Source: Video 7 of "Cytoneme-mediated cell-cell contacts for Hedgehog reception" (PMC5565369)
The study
The authors examine thin actin-based protrusions (signalling filopodia, or cytonemes) of Hh-producing posterior (P) cells and Hh-receiving anterior (A) cells, in wing discs and living pupal abdomens, and test what they do in Hh signalling.

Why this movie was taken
It shows the manual tracking used to measure filopodia facing wild-type tissue or a clone lacking the Hh receptor Patched (ptc16, induced by heat shock two days earlier). Dorsal abdominal histoblasts of one living pupa, about 30 hr after puparium formation; anterior left. Hh-producing P cells express the actin marker GMA-GFP (hh.Gal4). A: GMA-GFP Z-projection, inverted greys (dark = signal). B: same with MTrackJ tracks, one colour per filopodium; in labels, 1 = base, 2 = tip; orange 165 tracks mark dying larval epithelial cells. C: nuclear RFP (magenta) marks wild-type nuclei; the ptc clone lacks it; blue tracks 164.1 and 164.2 mark its limits just anterior to the A/P boundary. One frame per 30 s for 30 min; clock in minutes. Scale bars 10 µm.

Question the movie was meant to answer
How do filopodia of Hh-producing cells change over time, and does this depend on whether they face ptc mutant or wild-type territory?

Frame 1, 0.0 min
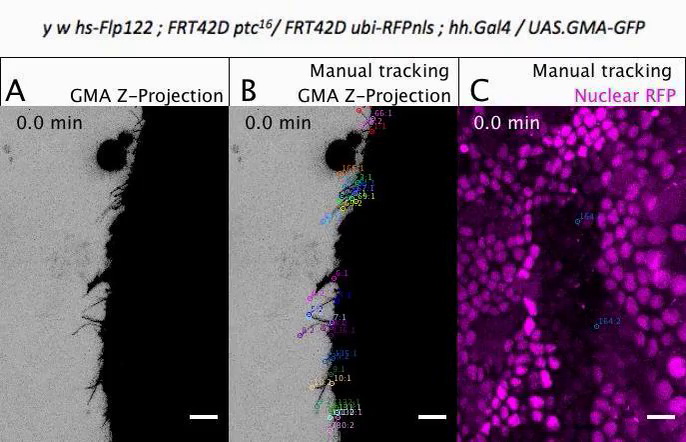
In the pupal abdomen, histoblasts proliferate and replace the larval epidermis. P cells make Hh, and A cells across the compartment boundary receive it through Patched (Ptc). Ptc both binds Hh and restrains Smoothened, so cells without it lose that binding site and switch the pathway on without ligand. P cells also send actin-rich filopodia basally into A territory, which are proposed to carry Hh or bring it into contact with its receptor. The experiment asks whether Ptc on the receiving side affects how these filopodia extend, persist and retract.

Only P cells express GMA-GFP, which binds F-actin. Their crowded signal merges into a solid mass. Beside the clone its edge lies about 13 µm anterior to the compartment boundary seen at cell-body level in a companion view of this pupa, so it probably already includes basal protrusions under A cells; only filopodia reaching beyond it can be resolved. The P front is already active, with fine processes, some branched or clustered, reaching several micrometres farther. The absence of nuclear RFP places the ptc clone across the middle of this front, with RFP-positive cells beyond its limits and along its anterior border. Some of the longest processes, about 10 µm, face the clone or lie near its lower limit, yet another clone-facing stretch is almost bare. One frame therefore cannot separate a Ptc effect from chance. The rounded GMA-positive bodies ahead of the front are probably dying larval cells.

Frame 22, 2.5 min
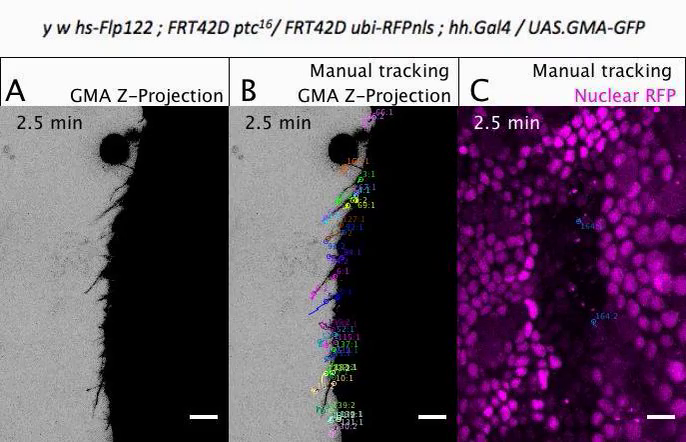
P cells are rapidly remodelling their filopodia while the compartment front stays in place. Near the clone's lower limit, the processes of about 10 µm present at the start withdraw within roughly two minutes, leaving only short spikes. The thick actin-rich cluster facing the clone thins to a finer process, still several micrometres long. Meanwhile the stretch that looked almost bare grows new short processes, picked up by newly started tracks from about 1 min. Beyond the clone's limits, the upper group persists with long, clearer shafts, and processes also extend at the lower end.

Growth beside retraction suggests local control, probably by the balance of actin assembly at each tip against disassembly or rearward flow. The clone outline barely changes, so these turnovers occur against a fixed pattern of Ptc. The early long and bare stretches were thus passing states. Both territories show turnover, but this interval is too short to establish a difference in lifetime or length.

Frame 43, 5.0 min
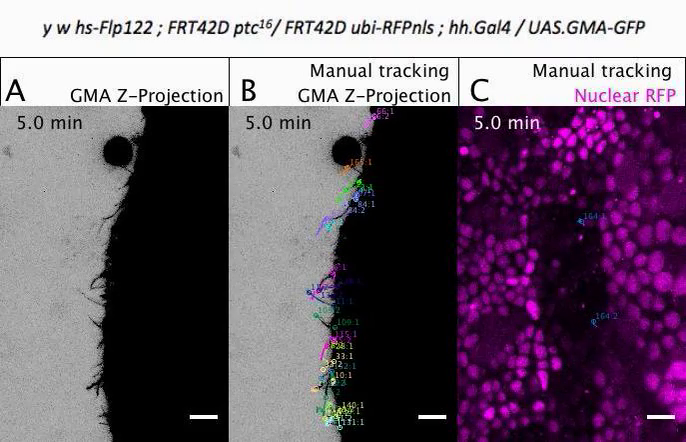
P cells keep replacing filopodia one at a time, and within the clone-facing stretch neighbouring parts now behave differently. In its upper half, the last short tracked processes are still present at 4.5 min but have gone by 5.0 min, leaving mainly stubs. In its lower half, the straight process stays about 10 µm long until 3.5 min, then curls and begins to shorten. Just beside it a separate, straighter filopodium starts at about 3.5 min and reaches about 11 µm by 5.0 min, while a third grows near the clone's lower limit. Repeated protrusion there suggests locally sustained actin assembly, and the curling may reflect contact or a slackening shaft.

Facing wild-type cells, the upper group loses several of its long shafts, though one near the clone's upper limit still reaches several micrometres. Below the clone, a slender process gives way to a stubbier, branched cluster.

The clone's RFP-negative outline stays put, so Ptc loss alone cannot explain this patchiness within the clone-facing front. Turnover in minutes occurs against both territories; any Ptc effect would have to emerge from lifetimes and lengths pooled across many filopodia.

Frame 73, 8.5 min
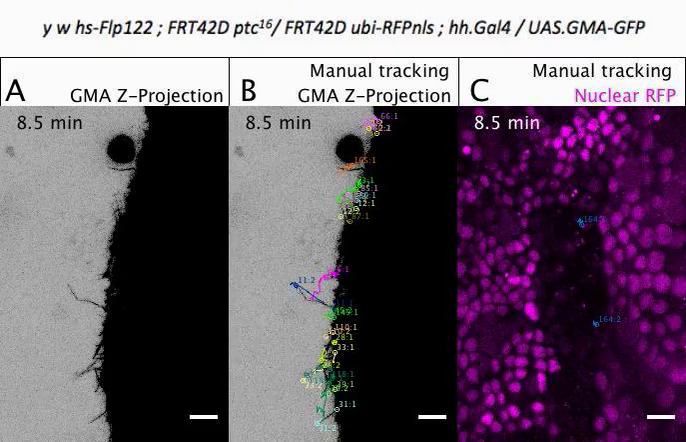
One P cell filopodium facing the ptc clone keeps growing while most of its neighbours turn over. It is the straighter process that began at about 3.5 min, and it lengthens from about 11 to 18 µm, the longest so far and roughly four histoblast diameters (mean about 4.4 µm; PMC8362982). Most of this advance comes before about 7 min. The tip then nearly stalls, and by 8.5 min the distal shaft is bent. Probably actin assembly at the tip outpaced rearward flow, then came into balance with it; the bend could reflect an obstacle, adhesion or slackening.

The clone is narrow enough that, in projection, this tip passes its anterior border and overlaps the first RFP-positive nuclei by a few micrometres. A filopodium can therefore cross the whole clone, and lack of Ptc in the cells along its path does not prevent extension. It is a single case: the clone's upper half still bears only stubs. P cells facing wild-type tissue are active too. Below the clone they extend processes of about 10 µm, mostly after 7.5 min, whereas the long shaft near the upper limit has gone and shorter ones replace it. The clone's limits barely move, so reach again varies within each territory.

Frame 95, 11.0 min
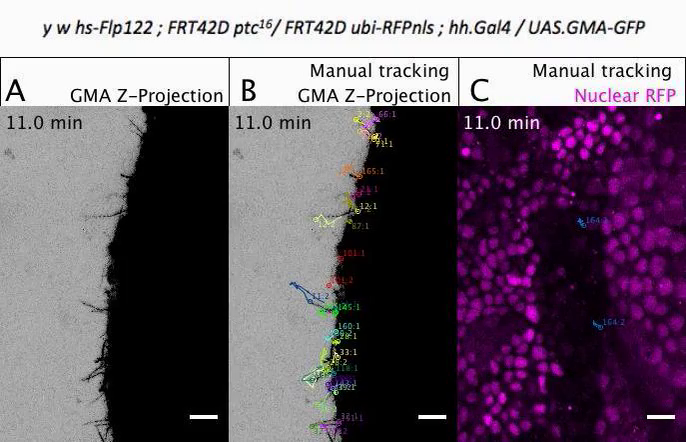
Two long P cell filopodia now move in opposite directions. The clone-facing filopodium that reached about 18 µm passes from stall into retraction after 9.0 min and shortens to roughly 11 µm, its tip returning along much the same line. Actin assembly at its tip has probably dropped below rearward flow or disassembly. Meanwhile a filopodium almost at the clone's upper limit jumps forward between 8.5 and 9.0 min, then creeps to about 17 µm. Such a reach is thus not unique to the first filopodium, though this one's position at the limit makes it poor evidence for either territory.

Another clone-facing process is lost by 10.0 min, but a short one appears in the sparse stretch by 11.0 min. Facing wild-type cells, the uppermost P cells extend fresh spikes, while the lower group stays branched.

The rounded GMA-positive body ahead of the upper front shifts posteriorly and merges with the P signal by 10.5 min; the projection cannot show whether it was engulfed or moved to another depth.

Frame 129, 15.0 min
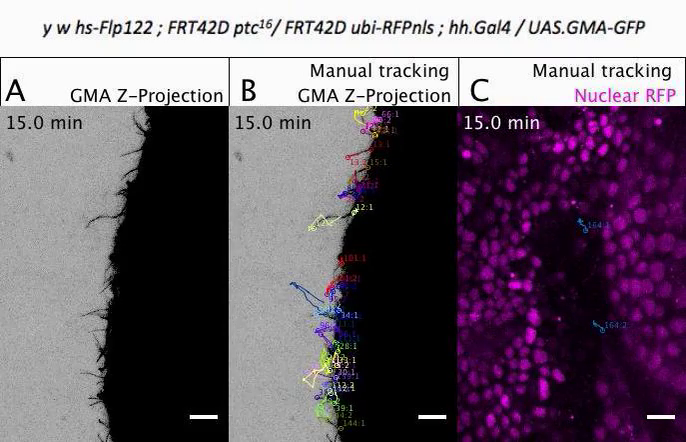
P cell filopodia now differ mainly in how long they last. The one at the clone's upper limit has held a length of about 17 µm since 11.0 min, its tip bending rather than withdrawing. Assembly and rearward flow are probably nearly balanced, or the tip is anchored, though contact with an A cell cannot be resolved here.

Facing the clone, the formerly longest filopodium pulls back to about 8 µm by 12.0 min, while new processes start beside it; by 15.0 min one of these has restored a reach of about 10 µm there. Another clone-facing process persists throughout; its tracked tip lies about 10 µm from its base, mostly along the front, so forward reach alone understates its length in this sparse stretch.

Against wild-type cells above the clone, a new filopodium tracked by 13.0 min extends steadily to about 10 µm by 15.0 min, most of it by 14.0 min; the lowest long process below is lost. Persistence and turnover thus occur in both territories, without an obvious Ptc-dependent split.

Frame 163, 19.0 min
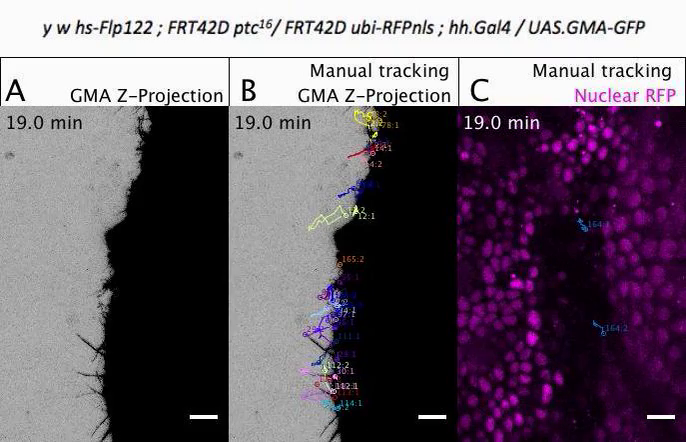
A GMA-positive bulge appears between 18.5 and 19.0 min just inside the clone's upper limit and protrudes roughly 4 µm ahead of the former P front. Orange track 165 identifies it as a dying larval cell, so this is not P cells advancing. Its abrupt arrival suggests contraction, or movement into the projected depth. The persistent process farther down this sparse stretch was already withdrawing, from about 12 to 5 µm by 17.0 min, and its track ends after 18.0 min, before the bulge forms, so retraction explains its loss better than concealment.

The filopodium at the clone's upper limit also retracts: it shortens from about 17 to 11 µm between 15.0 and 17.0 min, then faster as its shaft buckles, to about 4 µm by 19.0 min. Its long plateau was therefore reversible. The formerly longest clone-facing track also ends by 17.0 min.

Wild-type territory is split: P cells above the clone lose their long process, while those below extend straight ones, one present by 17.0 min and about 13 µm long by 19.0 min. That asymmetry within one genotype argues against reading Ptc dependence from this interval.

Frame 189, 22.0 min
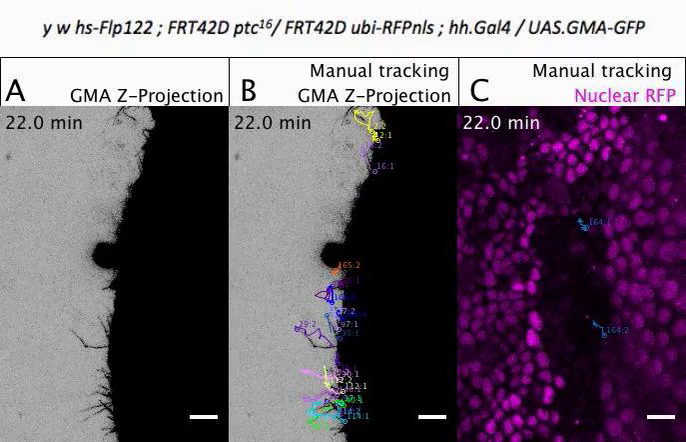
The dying larval cell rounds up quickly, then pauses. Between 19.0 and 20.0 min its broad bulge becomes a compact, GMA-positive body about 10 µm across, about 7 µm farther down the clone-facing front, and then barely moves. Cortical actomyosin contraction probably drives the rounding. In this tissue, larval cells are known to extrude from the epithelium and be engulfed by haemocytes (PMC8335404); neither is resolved here. Where the bulge had been, the exposed P edge carries no long filopodium.

P cells just below the clone keep one long filopodium for the whole interval. Its tip advances about 3 µm while its shaft becomes kinked, suggesting continued assembly with a change of direction or an obstacle. Farther below, new processes form a dense, branched fan reaching about 10 µm. Clone-facing cells bear mainly short processes, but wild-type-facing cells just above the clone are also nearly bare: their last tracked process, already only a few micrometres long, ends between 21.0 and 21.5 min. The contrast within wild-type territory again points to local variation rather than a clear Ptc effect.

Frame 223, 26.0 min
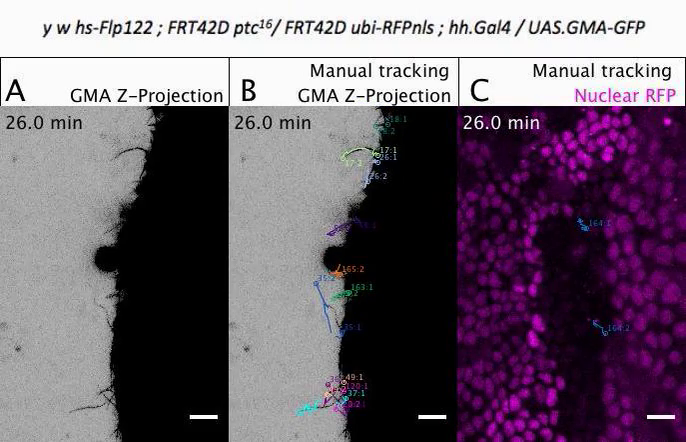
P cells exchange long filopodia for new ones on both sides of the ptc clone's limits. Below the clone, the kinked filopodium retracts and its track ends by 24.5 min. The fan farther down thins, leaving one long process reaching about 15 µm. Above the clone, the nearly bare wild-type-facing stretch recovers: a filopodium tracked from about 22.5 min arches forward to roughly 13 µm.

P cells at the clone's edges also extend again. A new process rooted just outside the upper limit, its tip slanting into the clone's span, reaches about 10 µm by 24.5 min and is still present at 26.0 min; it belongs safely to neither territory. From the lower limit, another nearly doubles its tracked length to about 20 µm, mostly after 25.0 min. It runs largely along the clone-facing front, perhaps guided by the basal surface, while several short neighbours disappear.

Lost processes are thus replaced within minutes in either territory, and lack of Ptc does not prevent renewed growth across the clone's span. The dying cell stays rounded, with no visible extrusion or engulfment.

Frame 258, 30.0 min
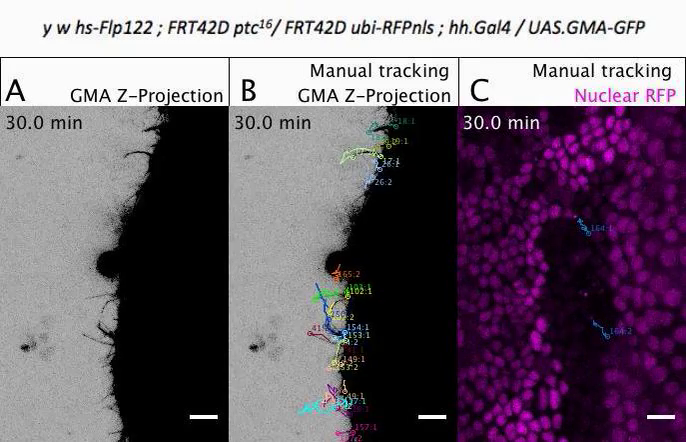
P cells end the movie by shifting protrusive activity again. The process at the clone's upper limit is lost soon after 27.0 min, and the one of about 20 µm along the clone-facing front pulls its tip back toward the lower limit. Several shorter processes replace it below the dying cell from about 28.5 min, and one rooted just below the lower limit reaches about 12 µm by 30.0 min. Probably actin assembly is renewed at local sites as older shafts disassemble or flow back.

Wild-type-facing P cells show the same mixture. Above the clone, the arched filopodium persists but shortens from about 14 to 11 µm, as fresh spikes appear beside it; below, the long process withdraws, leaving mainly short ones by the end.

The dying cell remains rounded. GMA-positive fragments far ahead of the front are probably cell debris, perhaps carried by a haemocyte.

Over 30 minutes, P cells thus build and lose filopodia of overlapping reach against either territory. Ptc is not required for extension or turnover here, but smaller effects need pooled measurements.

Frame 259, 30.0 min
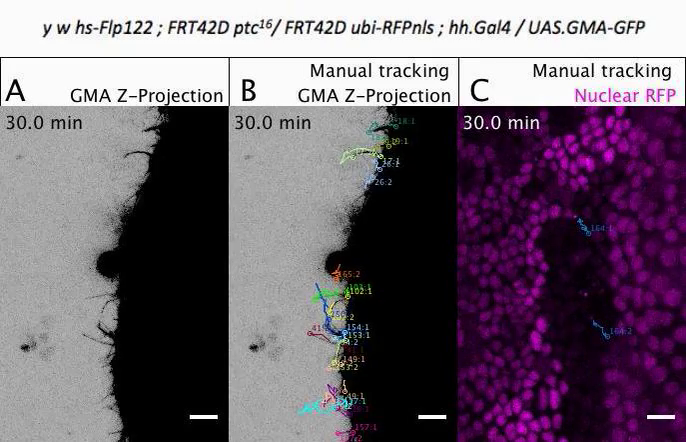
The P cells show no further change here: the clock is still at 30.0 min, and the filopodia, the rounded dying cell and the RFP-negative clone are all as they were. This is a repeat of the final time point, so it says nothing new about filopodium lifetime and does not mean that protrusive activity has paused.

The accumulated tracks of the ptc clone's two limits show what small steps add up to: each limit has shifted by roughly 6 µm over the movie, along similar paths, while the spacing between them has hardly changed. RFP-positive nuclei on both sides of the clone moved the same way, by about 3 to 4 µm, and the P front moved by about 4 µm. The clone was therefore probably carried along with the histoblast sheet, or with drift of the whole pupa, rather than growing or shrinking. Filopodia close to either limit should be assigned to mutant or wild-type territory using its position at that moment. The overlap in filopodium reach and turnover between the two territories still stands.

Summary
In the pupal abdomen, posterior (P) cells make Hh and send actin-rich filopodia into anterior (A) territory, where Ptc binds Hh and restrains Smoothened. Over 30 min these P cells constantly rebuilt short, often branched protrusions, and a few reached about 13–20 µm beyond the solid basal P edge, which itself lies well anterior to the cell-body boundary. Processes of about 10 µm withdrew by 2.5 min. One facing the ptc clone grew to about 18 µm by 7–8.5 min, its tip passing the clone's anterior border in projection, then retracted. Another, at the clone's upper limit, jumped forward by 9.0 min, held about 17 µm from 11 to 15 min and shrank to about 4 µm by 19.0 min. Later, long processes rose and fell below the clone (17–30 min), above it (from 22.5 min) and at its limits (24.5–30 min). Shifts between actin assembly and disassembly or rearward flow probably drive this turnover. A dying larval cell appeared by 19.0 min, rounded by 20.0 min and then stayed. The P front and clone limits shifted posteriorly together by a few micrometres, probably tissue movement or drift.

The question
This movie answers the question partly. It shows clearly that filopodia change within minutes, extending, stalling, bending and retracting singly. Dependence on Ptc is not settled. A long filopodium crossed the clone at 8.5 min and another ran from its lower limit along the clone-facing front at 26.0 min; long ones faced wild-type tissue at 19.0, 26.0 and 30.0 min. Cells without Ptc therefore do not prevent extension, crossing or retraction, and no consistent difference is visible. The long-lived filopodium at 15.0 min lies at the clone's limit and fits neither group safely. With one clone in one pupa, a dying cell hiding part of the front and uneven activity within each territory, modest effects on length or lifetime need pooled tracks.

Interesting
1. One filopodium jumped, held near 17 µm for about 4 min, then retracted over another 4 min as its shaft buckled. Its tip may have been anchored to an A cell; this is a guess, since A membranes are unlabelled. Label A membranes and a contact reporter, image faster, and ask whether contact predicts the plateau and its loss the retraction.

2. Filopodia recur at a few sites, notably near and below the clone's lower limit, while other stretches, including the clone's upper half, stay sparse. Certain P cells or basal sites may sustain actin assembly. I am moderately sure of the pattern, not the cause. Compare initiation sites with a random model and label single P cells.

3. The clone is elongated along the compartment boundary, with wild-type nuclei lining its anterior edge in a fairly smooth row. High Hh signalling may alter cell affinity or edge tension, but chance clone shape is possible; I am unsure. Compare many control, ptc and ptc smo clones, and laser-cut their edges.

